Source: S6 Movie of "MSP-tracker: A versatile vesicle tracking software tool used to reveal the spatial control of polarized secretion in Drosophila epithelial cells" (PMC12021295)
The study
The authors hold a tagged cargo in the endoplasmic reticulum of Drosophila ovarian follicle cells, release it in a synchronous wave by adding biotin (the RUSH system), film it, and track the vesicles that carry it.

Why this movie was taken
It follows Nidogen, a soluble basement membrane protein, in wild-type stage 8 egg chambers. At this stage the follicle cells migrate over the basement membrane and the egg chamber rotates. Grey signal is SBP-SNAP-Nidogen labelled with SNAP-SiR; Golgi and ER signal can appear in the same channel. Left: movie alone. Right: same movie with overlaid tracks of at least 1 µm net distance; the track colours are not explained. Text cards are included. Three parts, Zeiss Airyscan fast mode: cross-section, 23 min after biotin, 3.8 frames/s; section through the middle of the cells, 40 min, 2.3 frames/s; section through the basal region, 33 min, 2.3 frames/s. The printed clock is in seconds and appears to be time within a clip, although the caption says time since biotin. Scale not stated.

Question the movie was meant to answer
How do Nidogen vesicles move, and do their directions show any bias in each plane of the cell?

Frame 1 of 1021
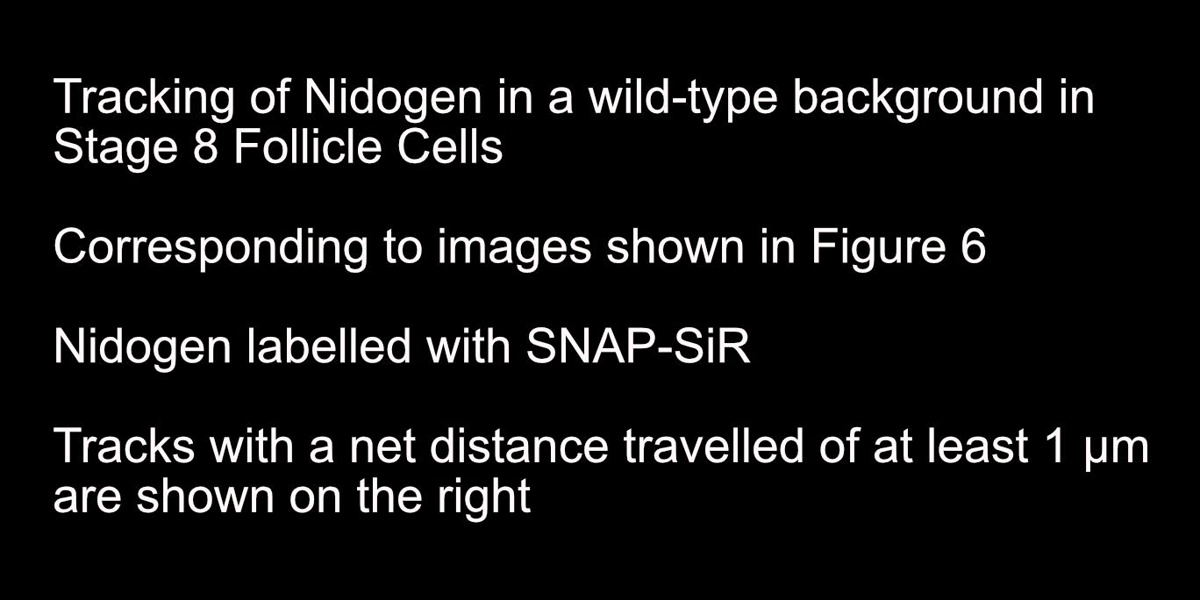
The system is the follicle cell epithelium, a single layer around the germline whose apical surfaces face the germline and whose basal surfaces crawl over the basement membrane, turning the stage 8 egg chamber. These cells also build that matrix. Nidogen, a soluble protein that in other work binds laminin and collagen IV, is made in the ER, passes through Golgi stacks scattered in the cytoplasm, and must leave on the basal side. In follicle cells, known microtubule arrays run mostly along the apical-basal axis with plus ends biased basally, while basal microtubules align with the migration axis. Kinesins or dynein could therefore give the carriers a direction.

In the RUSH system, SBP-tagged Nidogen is held on a streptavidin hook in the ER until biotin displaces it, so a wave of cargo moves together. The experiment asks whether carriers head basally in cross-section, and whether they favour a direction in the middle and basal planes. Keeping only tracks of at least 1 µm net favours directed runs over local jiggling.

This title card shows no cells, so it is no evidence of their state. By the first clip, 23 minutes after biotin, some Nidogen has probably reached the Golgi and post-Golgi carriers.

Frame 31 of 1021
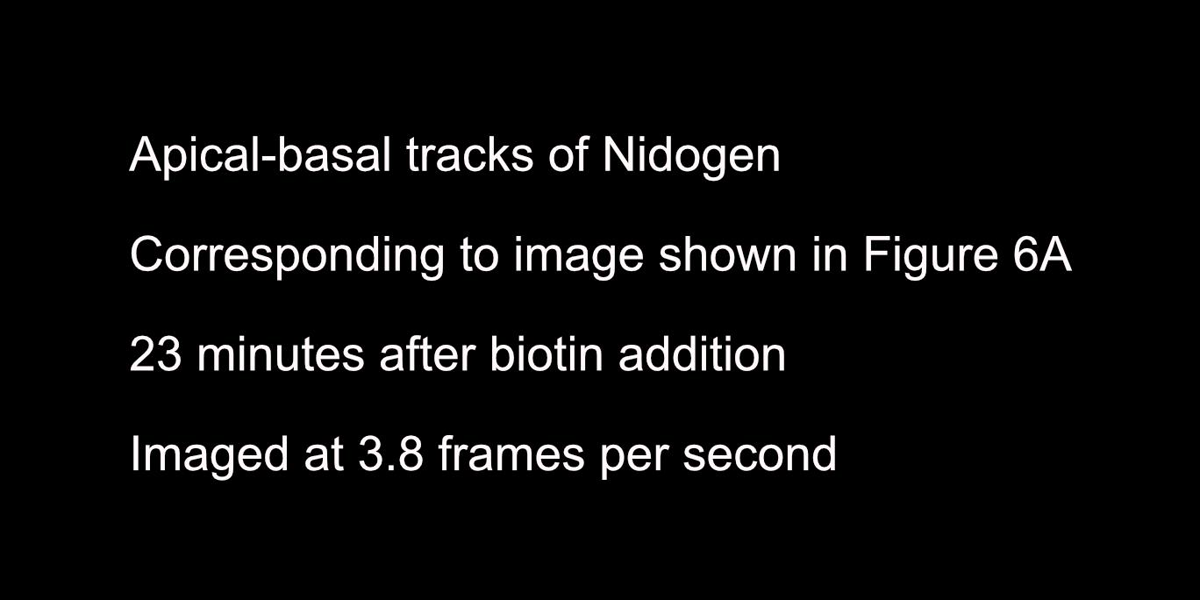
The follicle cells are still out of view; this second card only sets up the first test, how Nidogen carriers move along the apical-basal axis 23 minutes after biotin. A cross-section lays that axis in the imaging plane, so a run toward the basement membrane can be told from one toward the germline.

The sampling suits motor-driven transport: in other cells kinesin and dynein carry vesicles at roughly 0.5 to 2 µm per second, so at 3.8 frames per second a carrier would shift about 0.1 to 0.5 µm between frames, short enough to link into a track. If plus-end motors dominate on basally biased microtubules, basal runs should outnumber apical ones. Because that polarity is a bias and dynein may share the same carriers, some apical runs would be expected even for cargo destined for basal secretion. Nothing here yet supports either outcome.

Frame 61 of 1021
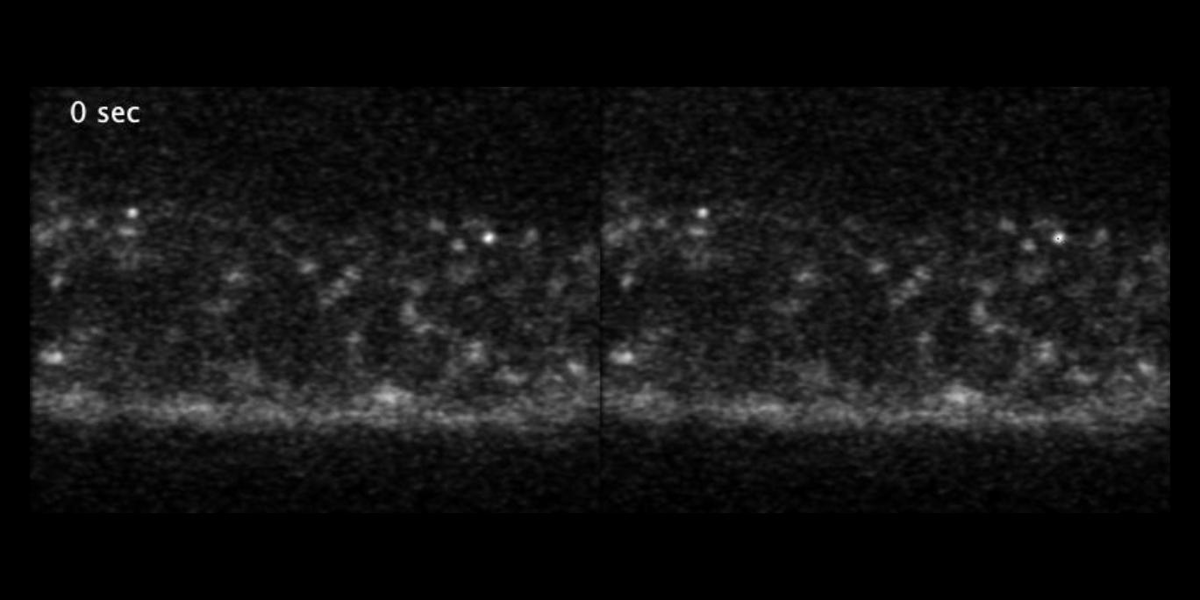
The follicle cells come into view with Nidogen already in several secretory compartments. Their basal side is probably the lower edge, where a continuous, uneven band of signal ends sharply; orientation is not labelled. That band could be Nidogen in the basement membrane, cargo still in basal ER, or both, since ER can appear in this channel. Above it, irregular, dimmer patches are scattered through the cytoplasm, as expected for the dispersed Golgi stacks of fly cells, with darker areas between them that may include nuclei.

A few compact, brighter puncta look more like carriers, each perhaps packed with concentrated cargo. The two brightest lie near the presumed apical limit of the signal, far from the basement membrane, and the tracker has marked one of them. If these are post-Golgi carriers, some must still cross most of the cell's height to reach it. One moment cannot show direction, so the basal-bias prediction remains untested.

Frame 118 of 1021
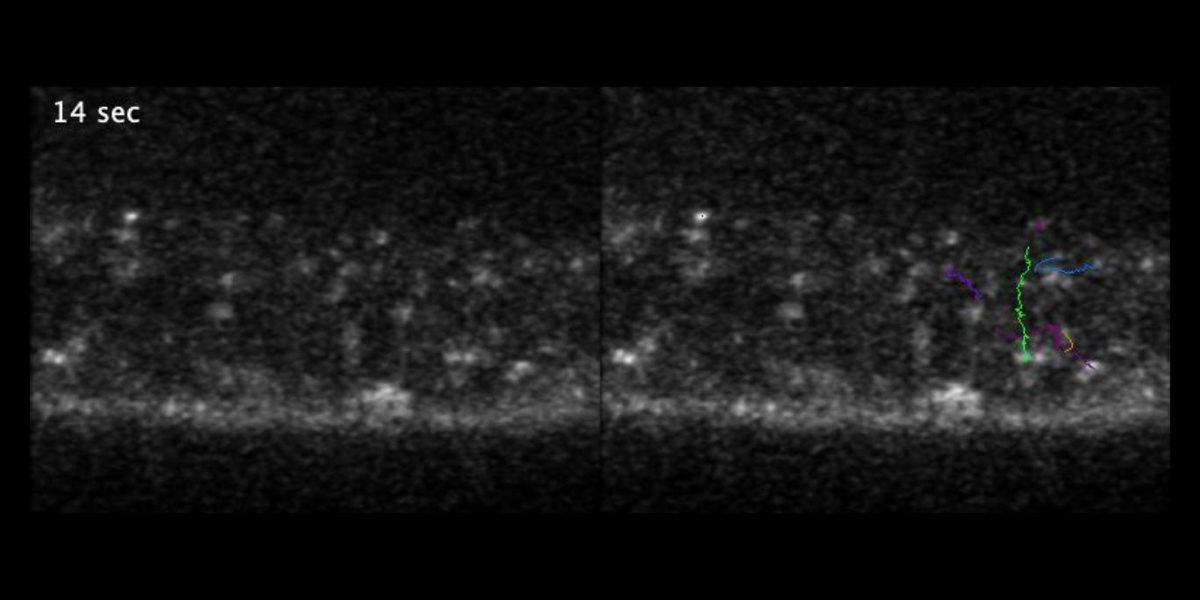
The follicle cells move Nidogen carriers both ways along the apical-basal axis, which suits a microtubule array biased in polarity, not uniform. The clearest basal journey is one carrier that starts in the apical part of the cytoplasm and crosses about half of the depth over about 12 seconds, advancing steadily but with small wobbles and stopping, so far, just short of the basal band. Its persistence points to motor-driven transport, probably mainly kinesin, with the wobbles perhaps reflecting pauses, opposing dynein or localisation noise.

Others behave differently. A second carrier jiggles, then runs basally; a third runs apically and then stalls there. A long track that appears between 2 and 5 seconds ends apically and covers a comparable depth much faster. Lateral runs also occur.

One of the two bright apical puncta hardly moves, so it may be a parked carrier or Golgi. The basal band persists. These few tracks cannot yet establish a net basal bias.

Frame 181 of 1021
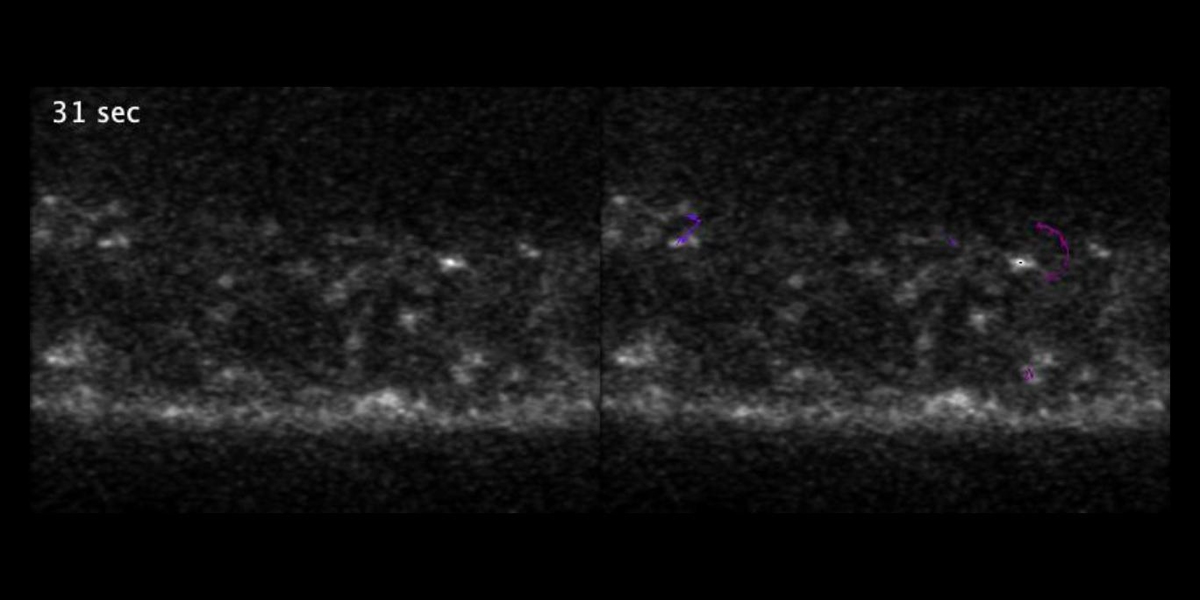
The follicle cells bring one Nidogen carrier to the basal side while others keep shuttling. The long basal traveller from the last note enters the basal band by about 22 seconds, slowing and turning sideways along it. Its track is gone by 26 seconds; secretion is possible, but loss into the bright band or out of focus would look the same.

Nearby, one carrier runs apically, then reverses and comes partway back, as expected if opposing motors act on it or it switches between microtubules of opposite polarity. Another covers much of the cell's depth apically within roughly 3 seconds, then veers laterally. An apical carrier instead creeps along a curve that bends basally over about 17 seconds, perhaps steered around an organelle.

The bright apical punctum that seemed parked stays put until about 28 seconds, then shifts basally, which favours a paused carrier over a Golgi stack. Basal delivery therefore looks intermittent, and a net bias still needs counting.

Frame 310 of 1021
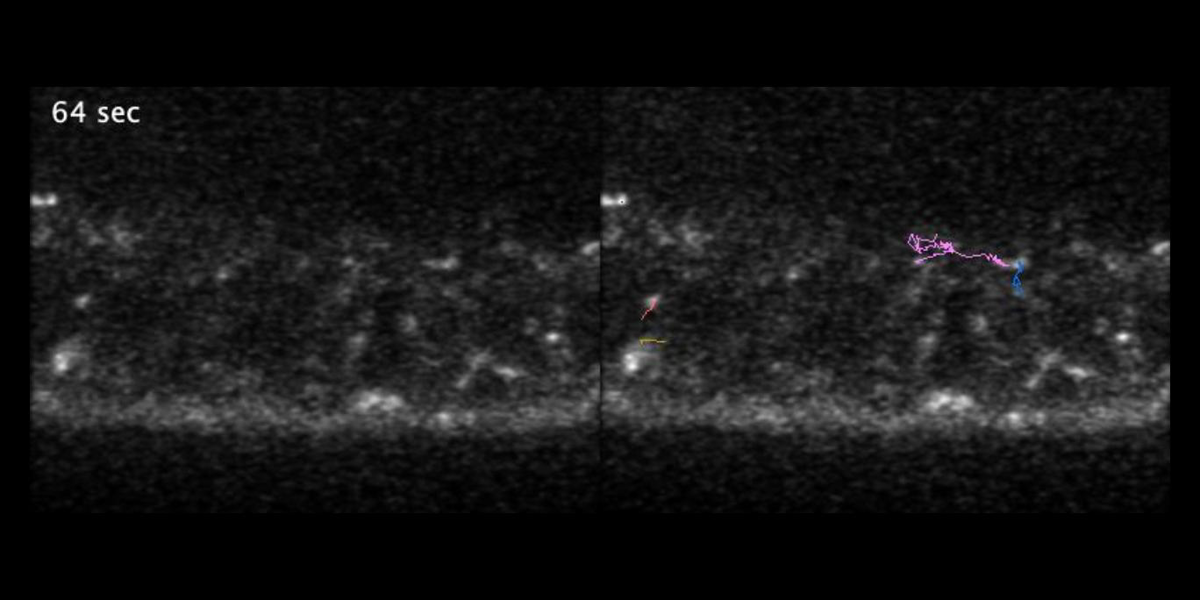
The follicle cells keep moving Nidogen basally during this half minute, now mostly in short steps among local and lateral shuffling. The clearest basal run starts just beneath the apical edge at about 36 seconds, hesitates briefly, then crosses a little under half of the cell's depth by 41. Among displayed tracks with a clear net apical-basal displacement, about eleven go basally and three apically, which suits a basally biased array that still allows reverse runs.

One carrier shows stop-and-go transport in the apical cytoplasm: it jiggles in place from about 45 to 53 seconds, then advances sideways until 64, over roughly half the cell's depth in distance. It may be waiting between tracks and then riding a microtubule that lies off the apical-basal axis, or being shared by opposing motors. Deeper down, another moves a short way apically and then jitters until about 59 seconds.

The apical punctum that had begun to move loses its track by about 37 seconds beside a chain of bright signal, which changes shape and mostly disappears by 53. A second bright apical punctum stays almost still from about 29 to 46 seconds, so long waits occur near the apical side too. The larger mid-band basal patch persists, more like Golgi or ER. Any basal bias must therefore emerge from many interrupted journeys.

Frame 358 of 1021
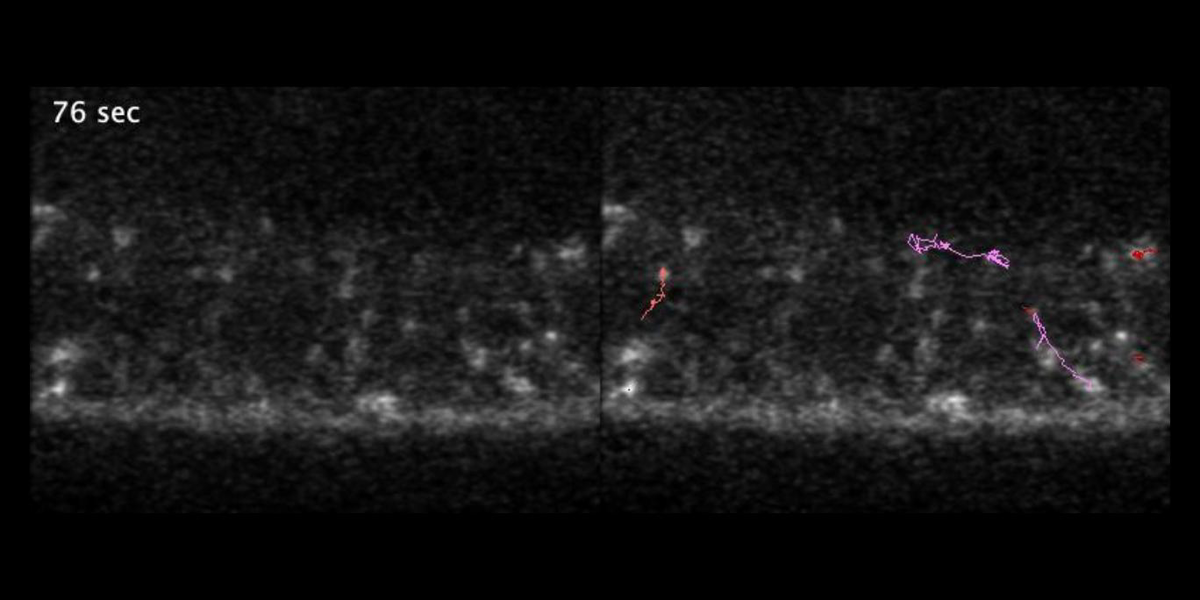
The follicle cells now send several Nidogen carriers basally in quick succession, the strongest hint so far of the predicted bias. In one narrow zone of cytoplasm, two carriers run basally from the apical region by about 70 seconds. A bright third one starts at mid-depth where these runs leave off, hesitates with a short back-and-forth until about 74 seconds, then moves quickly to just above the basal band by 76. Shared basal-directed microtubules could explain the repeated route, although the tracker may be splitting one carrier's journey into pieces.

Elsewhere, another carrier covers roughly a third of the cell's depth basally between about 66 and 70 seconds, fast enough to suggest kinesin-driven transport. Traffic is still not one-way: a carrier inches apically with a pause, and another moves laterally and apically near the apical edge. The sideways traveller from the last note has stalled and jitters. None of these tracks shows secretion.

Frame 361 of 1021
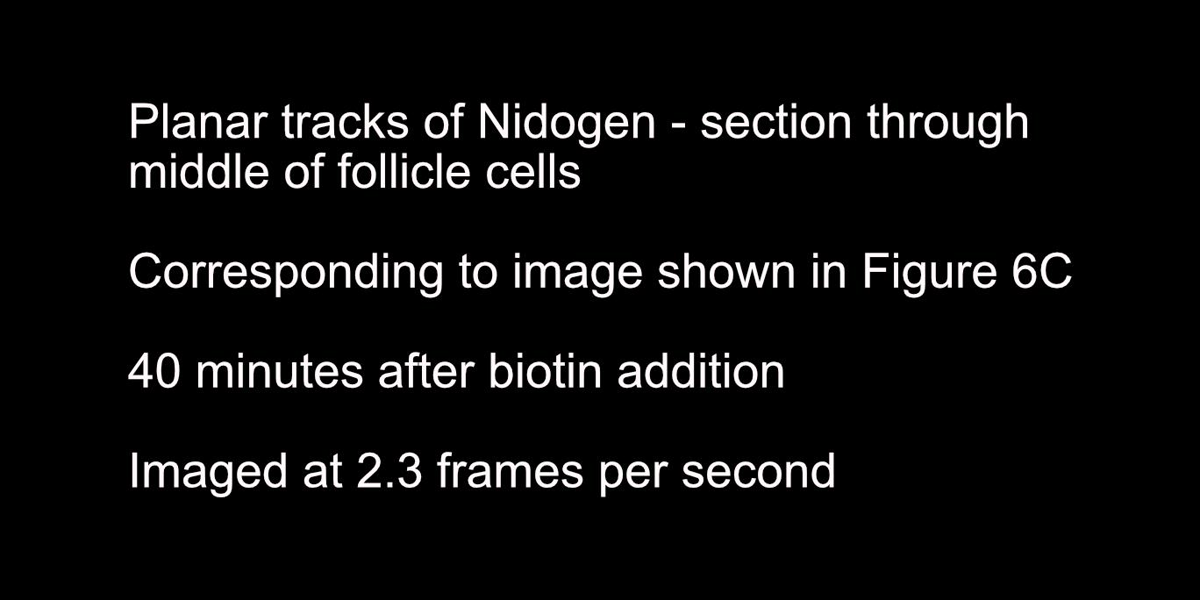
The follicle cells end the cross-section clip still delivering Nidogen basally. By 77 seconds the bright carrier has reached the upper edge of the basal band, another carrier nearby has stepped basally, and a new track is growing basally along the start of the bright carrier's route. Because the two tracks advance together, a shared route used by separate carriers now looks more likely than one journey split by the tracker. Fusion with the basal membrane is still not shown.

The next test asks about the plane through the middle of the cells. If most microtubules there run apical-basal, many carriers should cross this plane end-on and appear only briefly, while sideways runs would report tilted or lateral microtubules. With no planar polarity in that array, these runs should show little net direction. By 40 minutes more Nidogen has probably left the ER, so differences from the first clip could reflect time as well as depth.

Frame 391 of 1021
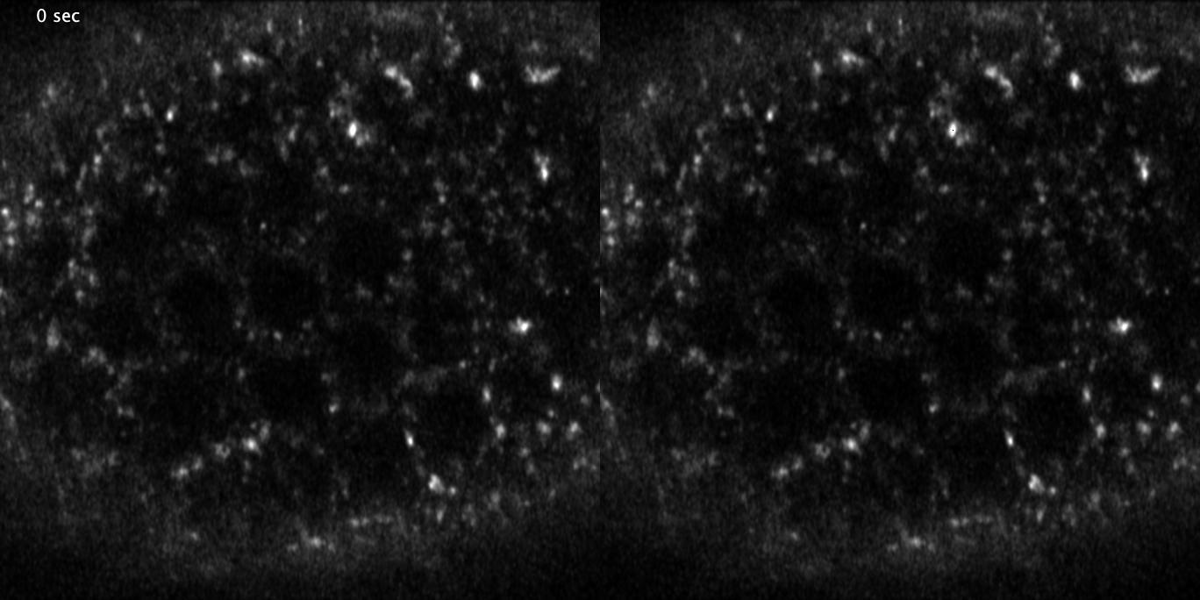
The follicle cells now come into view near mid-height, with Nidogen spread through the cytoplasm between rounded dark areas that are most likely nuclei. Many small, faint puncta could be carriers. The fewer, brighter and often irregular clusters look more like Golgi stacks still holding cargo, although carriers crowded together would look similar. That mixture suggests export is still under way at 40 minutes.

The egg chamber is curved, so this flat plane probably cuts cells at different heights: around the nuclei in the centre, and progressively more basally toward the margin, where the signal becomes a diffuse haze. That haze may be basal ER, secreted Nidogen or out-of-focus signal. It also means that, near the margin, apical-basal runs would tilt into the plane and could pass for planar movement. No tracks are displayed yet, so the expectation of little net planar direction is still untested.

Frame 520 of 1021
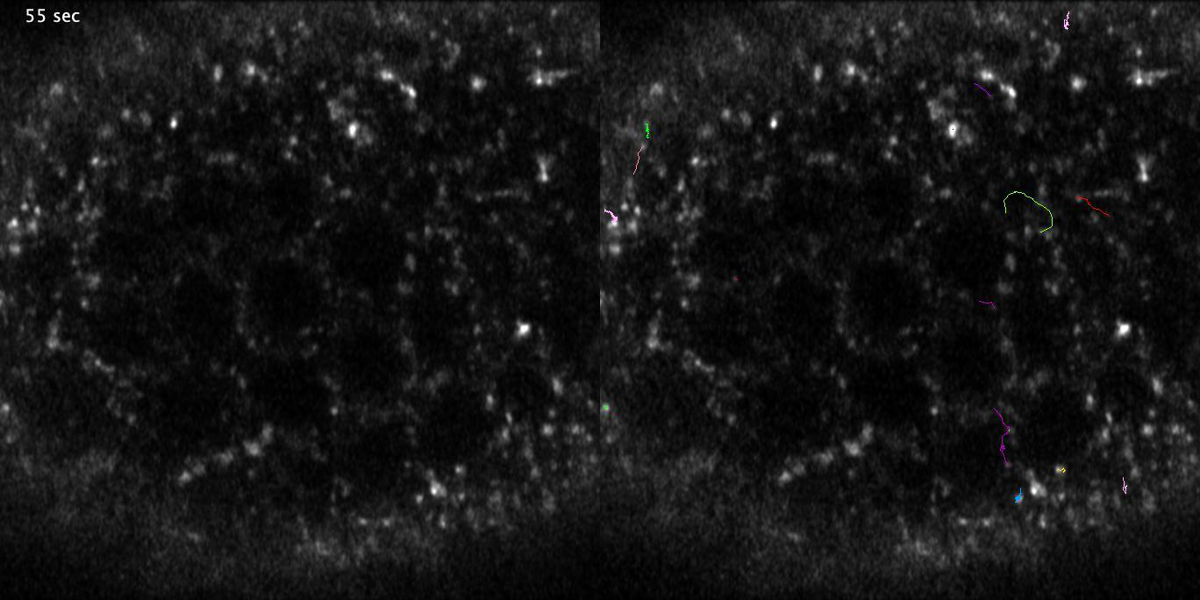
The follicle cells move Nidogen in many directions at mid-height, with no shared heading among the displayed tracks. Runs lying near one line across the plane are somewhat more common than runs across it, about 23 of 36, but they split almost evenly between its two directions, so any planar order here is weak and not one-way. Only a handful of tracks appear at once amid many faint puncta, and most are short, as expected if apical-basal carriers cross the plane almost end-on; dim or crowded puncta may also escape tracking.

Some carriers do travel in-plane. One threads the cytoplasm between nuclei toward the margin for nearly 30 seconds, slowly and with wobbles, while another makes a broad hook within about 9 seconds, ending turned back. Curved microtubules or a switch between them could explain the hook. Other carriers jitter in place, perhaps tethered or waiting for a motor.

Most of the bright irregular clusters keep their places relative to each other for the full 55 seconds, supporting Golgi stacks as their identity, while the whole layer creeps slightly in one direction. Near the curved margin, tilted basal-apical runs could still pass for planar ones.

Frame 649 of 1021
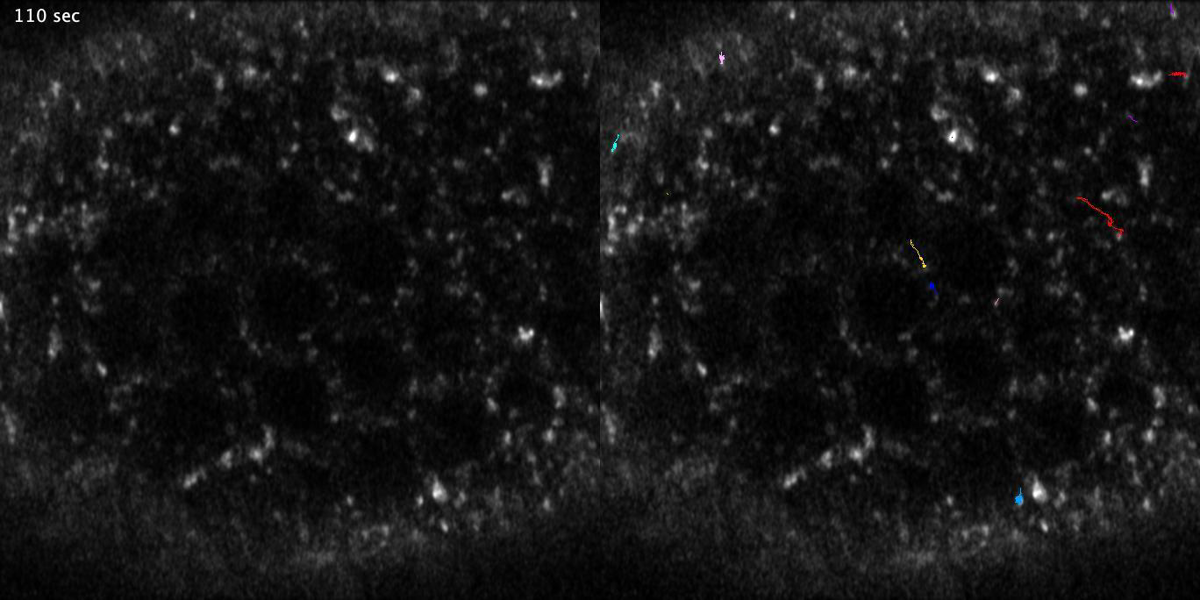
The follicle cells still move Nidogen without a shared heading at mid-height, yet most runs now lie near one line: about 24 of 29 fall within 45 degrees of it, equally in both directions. Between two neighbouring nuclei, two carriers starting close together depart in opposite directions: one moves a short way and then stalls by about 101 seconds, while the other jitters around 83 seconds before running the other way by 92. That narrow cytoplasm probably holds microtubules of mixed polarity, though different motors on the carriers could give the same result.

Another carrier, parked near the margin, covers a longer path toward it between about 65 and 75 seconds; its track then doubles back, by return or by a wrong link. A third, after its earlier run, mostly pauses and then creeps onward. A carrier beside a bright cluster jitters throughout, as if tethered there or still attached to the Golgi.

Nuclei and bright clusters shift together along that same line, by roughly a seventh of a nuclear diameter since the clip began. If nuclei are about 5 µm wide, this is near 0.4 µm per minute, close to the 0.5-0.6 µm per minute reported for rotation at stages 6-8 (PMC5720821), so the cells are probably migrating, although sample drift is possible. It is far too slow to make the quick runs, but it can carry along a paused carrier.

